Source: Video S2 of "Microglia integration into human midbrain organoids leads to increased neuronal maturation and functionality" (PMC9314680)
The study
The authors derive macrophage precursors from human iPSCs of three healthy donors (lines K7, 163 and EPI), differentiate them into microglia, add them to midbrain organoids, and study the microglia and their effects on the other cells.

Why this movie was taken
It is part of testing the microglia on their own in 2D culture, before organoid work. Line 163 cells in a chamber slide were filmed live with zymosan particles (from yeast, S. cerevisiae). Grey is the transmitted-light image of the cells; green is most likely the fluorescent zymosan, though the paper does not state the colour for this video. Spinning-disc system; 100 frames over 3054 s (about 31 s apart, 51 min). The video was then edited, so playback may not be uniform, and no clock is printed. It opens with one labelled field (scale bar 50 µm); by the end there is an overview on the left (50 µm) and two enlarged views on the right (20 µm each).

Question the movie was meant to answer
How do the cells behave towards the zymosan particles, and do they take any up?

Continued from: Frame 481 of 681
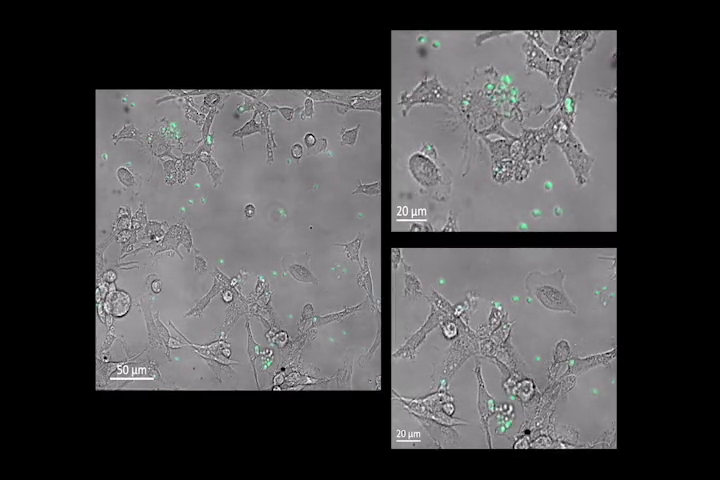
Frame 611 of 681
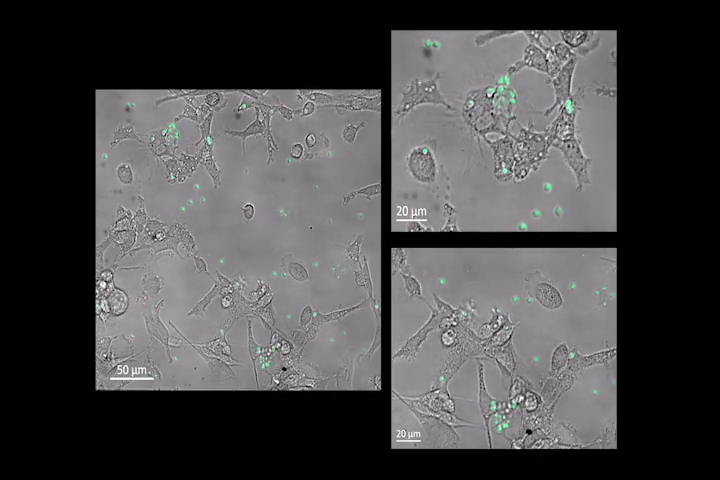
The microglia are consolidating what they have caught, and the oval cell completes the movie's clearest uptake sequence. The particle it had wrapped now sits just inside a smooth cell edge, with the ragged membrane gone. Cell and particle came together, the body moving about 4 µm toward the particle and the particle about 3 µm toward the body, and the opposite fringe withdrew, leaving small specks on the slide. Cup closure, then myosin-driven retraction, would explain this, though the transmitted-light view cannot prove closure.

The granular spread cell has pulled in its ruffled margin, leaving fine retraction fibres, and holds many zymosan signals in a rounded lobe. Its nucleus barely shifts while the particle group is drawn about 2 µm toward it, so the cell is hauling its catch inward rather than crawling over it. A few particles still protrude at the lobe's tip, where a neighbour now extends a process, perhaps to compete for them. The vesicle-rich cell's signal is bright again, which favours a change of depth over loss of label, unless another particle has joined it. The branched cell keeps its load.

In the lower group, cells now border the clump on both sides, with particles against them, so it is no longer ignored. The lone cell shrinks its lamella and still does not engulf the particle at its margin, and most open-space zymosan stays put, so capture evidently requires contact but contact is not always enough.

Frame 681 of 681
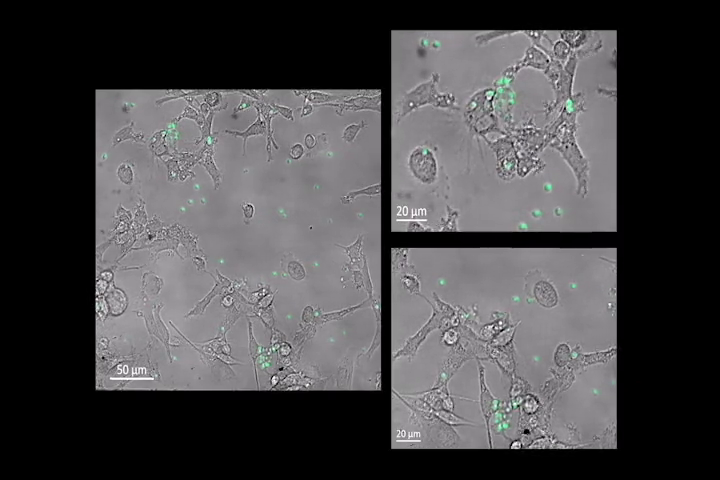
The microglia keep what they captured while going on exploring, and the movie ends with uptake well supported. The oval cell still holds its particle just inside its edge, and the vesicle-rich cell's signal now lies about 4 µm further from its margin, in a bright compartment, probably a phagosome carried inward. The granular spread cell keeps its loaded lobe; the neighbour touching the tip takes no visible share, so my idea of competition gains no support.

The star-shaped cell to its side turns its process into a lobed, granular ruffle within a few steps, and the branched cell's foot lengthens by roughly 6 µm, so eating has not stopped actin-driven movement.

Capture remains local. Four particles below the upper cluster barely move, the lone cell ignores its neighbours, and much of the lower clump stays between cells. These microglia therefore bind, wrap and probably internalize zymosan they touch; acidification or digestion cannot be judged here, nor internalization confirmed without a depth or quenching test.

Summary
Microglia use actin-driven protrusion to explore, receptors to hold particles and membrane wrapping to engulf them; receptors and actin are inferred here from other work. Recording lasted about 51 min. Successive acquired images follow one another about every 6–7 frames before and after the layout change, so playback is nearly uniform and one frame is roughly 4.5 s.

At frames 5–35 (the first 2.5 min) cells probed in place while sparse zymosan drifted, and one promising particle beside a lamella moved away. A bright signal landed beside the branched cell's process in one step by frame 45 and held there to the end; by frame 157 (about 12 min) several bodies had also settled on a granular spread cell. From frames 191–225 edges turned over rapidly; one clump floated past and another settled between cells. By frame 375 (about 28 min) the vesicle-rich cell had reached a particle and drawn it inward, and the granular cell had spread around a group. The oval cell reached for its neighbour (481, about 36 min) and held it inside its edge (611, about 46 min). At frame 681 these loads persisted while cells kept remodelling.

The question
The movie answers partly, but strongly in favour of uptake. Cells ruffle, extend processes, hold particles and wrap membrane around them. The best evidence is the oval cell (375, 481, 611) and the vesicle-rich cell (225, 375, 681), where particles begin outside and end within the cell outline; the vesicle-rich cell's particle travels about 11 µm from first position to its place at frame 375, most of it after contact. The granular cell's loaded lobe, the spindle and long-process cells' captured signals (481) and the branched cell's retained signal (681) add support. Not every encounter leads to capture: the lone lamellar cell leaves a particle at its margin, and much of the lower clump stays between cells. Without depth information, quenching or a no-uptake control in this movie, particles on top cannot be excluded, and digestion was not tested. The paper's separate z-stack of the same line (Video S4) shows most bright zymosan spots ringed by IBA1 signal at their brightest plane, which supports internalization, but those are not these cells.

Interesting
1. The granular cell brings its target to itself. Between frames 225 and 681 its nucleus moves less than about 4 µm, while its ruffled margin spreads over the particle group and then retracts, drawing the group about 6 µm inward; its earlier load on the other side moves about 10 µm toward the nucleus. This looks like spreading over several particles, then contraction, rather than chemotaxis. Confident of the movements, unsure of the forces. Test by tracking actin and membrane markers with zymosan or inert beads, with Dectin-1 blockade or myosin II inhibition.

2. The branched cell's load stays where it landed for about 48 min, shifting less than 2 µm during the enlarged view, with no clear transport to the body. It could be a phagosome maturing locally, or a surface-bound cluster at the contact between two cells. Confident of the persistence, not of the compartment. Test with pH-sensitive zymosan, LAMP1 imaging and dynein inhibition.

3. Neighbouring cells differ in response: a particle lies at the lone cell's margin from frame 175 to the end, about 38 min, without visible uptake, while others load heavily. This could reflect receptor levels, activation state or lack of real membrane contact. Low confidence from so few cells. Test by scoring uptake per contact, then staining the same cells for Dectin-1 and TLR2.

